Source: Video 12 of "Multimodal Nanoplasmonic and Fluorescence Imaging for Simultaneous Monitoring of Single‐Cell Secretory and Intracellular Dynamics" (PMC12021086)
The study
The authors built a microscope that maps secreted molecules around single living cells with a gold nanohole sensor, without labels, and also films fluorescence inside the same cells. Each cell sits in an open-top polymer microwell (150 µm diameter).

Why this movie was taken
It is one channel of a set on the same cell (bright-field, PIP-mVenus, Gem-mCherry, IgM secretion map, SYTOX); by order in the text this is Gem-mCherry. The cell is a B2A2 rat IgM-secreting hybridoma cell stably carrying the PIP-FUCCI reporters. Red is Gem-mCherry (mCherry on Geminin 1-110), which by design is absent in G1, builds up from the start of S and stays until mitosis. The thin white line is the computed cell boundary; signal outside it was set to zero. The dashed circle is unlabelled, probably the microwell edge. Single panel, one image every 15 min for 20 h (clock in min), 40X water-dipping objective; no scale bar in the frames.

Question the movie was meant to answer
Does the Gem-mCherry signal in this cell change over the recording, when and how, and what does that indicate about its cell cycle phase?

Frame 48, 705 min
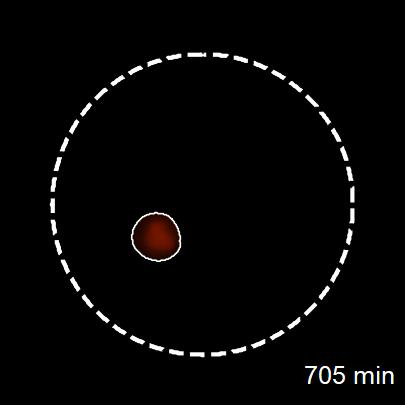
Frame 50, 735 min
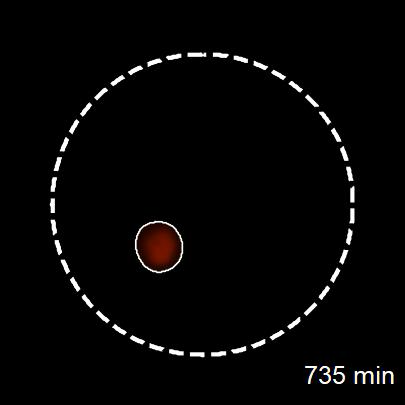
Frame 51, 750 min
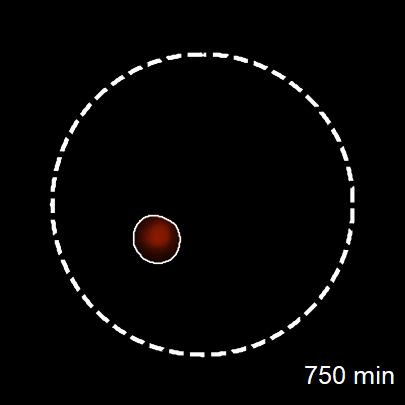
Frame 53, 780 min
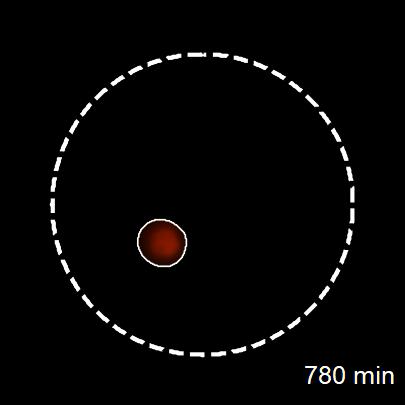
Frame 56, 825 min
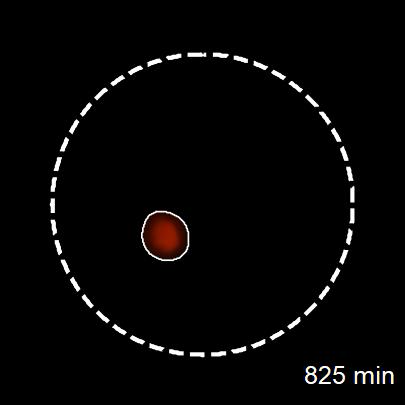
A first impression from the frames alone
The cell holds Gem-mCherry for many hours after the inferred S/G2 change and never divides. Seen: the reporter rises from about 105-120 min to 1200 min with no sustained loss, spread through the cell, or furrow. Mixed: the notes on the companion film put PIP-mVenus back from about 630-705 min, so the cell spends roughly 8-9 h with both reporters present. Known from the work cited in the notes: G2, or G2 with mitosis, averages about 2-3 h in other cells. Inference: this is a delayed or arrested G2, perhaps from light dose, isolation, DNA damage or the secretory load. Because IgM is mapped from the same cell, it could show secretion from an undivided, probably 4N cell. A long normal G2 in this hybridoma is not excluded.

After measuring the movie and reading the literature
Cell stays in apparent G2, never dividing
One antibody-secreting cell (1 of 1 followed in this film set), scored by its authors as reaching the pre-division phase at about 7.5 h, keeps both cell-cycle reporters on and does not divide before filming ends at 20 h; the paper states and plots this, and whether the phase is abnormally long is untested beyond comparison with one dividing cell.

What cannot be shown comes first. No DNA content, damage marker, light-dose control, bulk G2 length or filming beyond 20 h is available, so delay, arrest and cause remain untested. The count is one held cell, against one cell that divides.

The observation itself holds. The cell begins in G1 with PIP-mVenus high and Gem-mCherry near zero. PIP collapses at 75-105 min and Gem climbs, as expected at S entry. PIP lifts from baseline at about 450 min, rises steeply from 630 min and regains its G1 level by 855 min. Gem keeps rising to 1200 min; single-step dips reach 8%, but no hour after 5 h loses more than 2% net. Its display saturates from about 1050 min; the published curve is still climbing at 20 h. One outline is present in 81 of 81 frames, no furrow is seen and SYTOX is not visibly positive, though its near-zero mean creeps up late. My Gem measurement was not repeated on a dividing cell; the published Gem curve for that cell, which collapses at division, stands in.

The start of G2 depends on criterion, so the undivided interval is 12.5, 9.5 or at least 5.75 h. The paper's one dividing cell takes about 4.5 h from first PIP lift and about 3 h from the steep rise; its outline splits at 405-420 min. The difference is about threefold, one cell against one cell. Gem also reaches about five times that mother's peak, but its late slope nearly doubles, so duration alone does not explain the level. Phase lengths vary in other lines (abstract), and a slow but normal G2 is almost as likely as a delay.

Retained geminin speaks against the mitotic bypass seen after G2 damage, where geminin is lost over about 4 h. A late mitotic arrest is not closed. Cell area and IgM gain slow near 10 h, which would fit a stall; against that, Gem synthesis continues, IgM rises again after about 1020 min and area recovers by 1200 min. Light is a possible cause given the mercury lamp and repeated multichannel imaging, nothing more.

The source paper already says G2/M lasted to the end of observation, shades it in Figure 4 and reports this cell's lower IgM rate in it. I did not view the supplement's images. Prolonged G2 seen by FUCCI is a known kind of event. What remains is a question: how long G2/M lasted in the 24 recorded cells, and whether less light shortens it.

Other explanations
1. Normal slow G2 or tail of the distribution (about 40%): for, n = 1 and 'representative'; against, the single dividing cell takes about 3-4.5 h. 2. S phase continues until about 10-12 h (about 10% that this removes the long hold): for, PIP rises slowly from 7.5 h and breaks at 10.5 h; against, PIP is fully back at 855 min, leaving 5.75 h even so, though 5.75 h is only modestly above the dividing cell's 3-4.5 h. 3. Missed or failed mitosis: needs a Gem collapse; none at any of the 15-min steps, whereas the dividing cell loses Gem within about one step (Fig 4h) and its outline splits; <3%. 4. G2 exit into a tetraploid G1: needs geminin loss, about 4 h; not seen by 20 h; <3%. 5. Late mitotic arrest: both reporters would stay high and this round suspension cell gives no rounding cue; no plate seen at this resolution; about 5%, not closed for the last 1-2 h. 6. Artefact (scaling, bleed-through, bleaching, focus, death): PIP and Gem have different time courses, no repeated frames, no visible SYTOX; saturation hides amplitude; <3%. 7. Light as cause of a delay: mercury lamp, four fluorescence channels, 15-min interval; no dose control, plausible only. Isolation, DNA damage and secretory load are equally untested.

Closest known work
Nearest: PMC12021086 (opened), same cell, observation stated and plotted; left as new is only the question of whether this G2 is abnormally long, which is unproven. PMC11564245 (opened, passages): PIP-FUCCI in endothelial cells; cycle about 16 h, G1 8.1 h and S about 5 h, leaving about 2-3 h for G2/M (my subtraction); mitosis always followed G2 in imaged cultured cells; proposes G2 stalling in retinal tip cells. Same reporter and concept, different cell, no secretion. PMC12316910 (opened, passages): DNA-damaged G2 cells delay or exit to tetraploid G1 with slow geminin loss; here no geminin loss. PMC4202296 (opened, passages): irradiated HeLa-Fucci cells have a prolonged geminin phase, Chk1-dependent; controls <15 h for all of S/G2/M. This cell's S/G2/M is already >18 h, but in another line. PMC10365996 (opened, passages): earlier platform; hybridomas divide in wells and secretion plateaus before mitosis; no FUCCI. PMC11219882 (opened, passages): PIP-FUCCI phase logic. Abstract only: PMC10620154 (light prolongs mitosis, not G2), PMC6940793 (ER stress, G2/M arrest), PMC6423720 (variable phase lengths).

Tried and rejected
Looked for missed division (outline count, shape, bright-field montage), Gem dips, repeated frames, saturation, death signal and S-phase overrun. Opened the file labelled Video 17 expecting the dividing cell's Gem channel; it shows IgM maps. Its outlines served as the division control, and published Fig 4h as the Gem-loss control: my own Gem measurement has therefore not been run on a dividing cell, and the red values in a check are not Gem. In frame 29 that film's mask splits into three regions before settling at two, so outline counts there have a one-frame error. Sensor saturation as cause of the IgM plateau is not favoured (dividing cell reaches about 1.7e3 against about 0.75e3 here), but local antibody depletion is not excluded. Searches for hybridoma G2 length or arrest with secretion gave nothing closer.

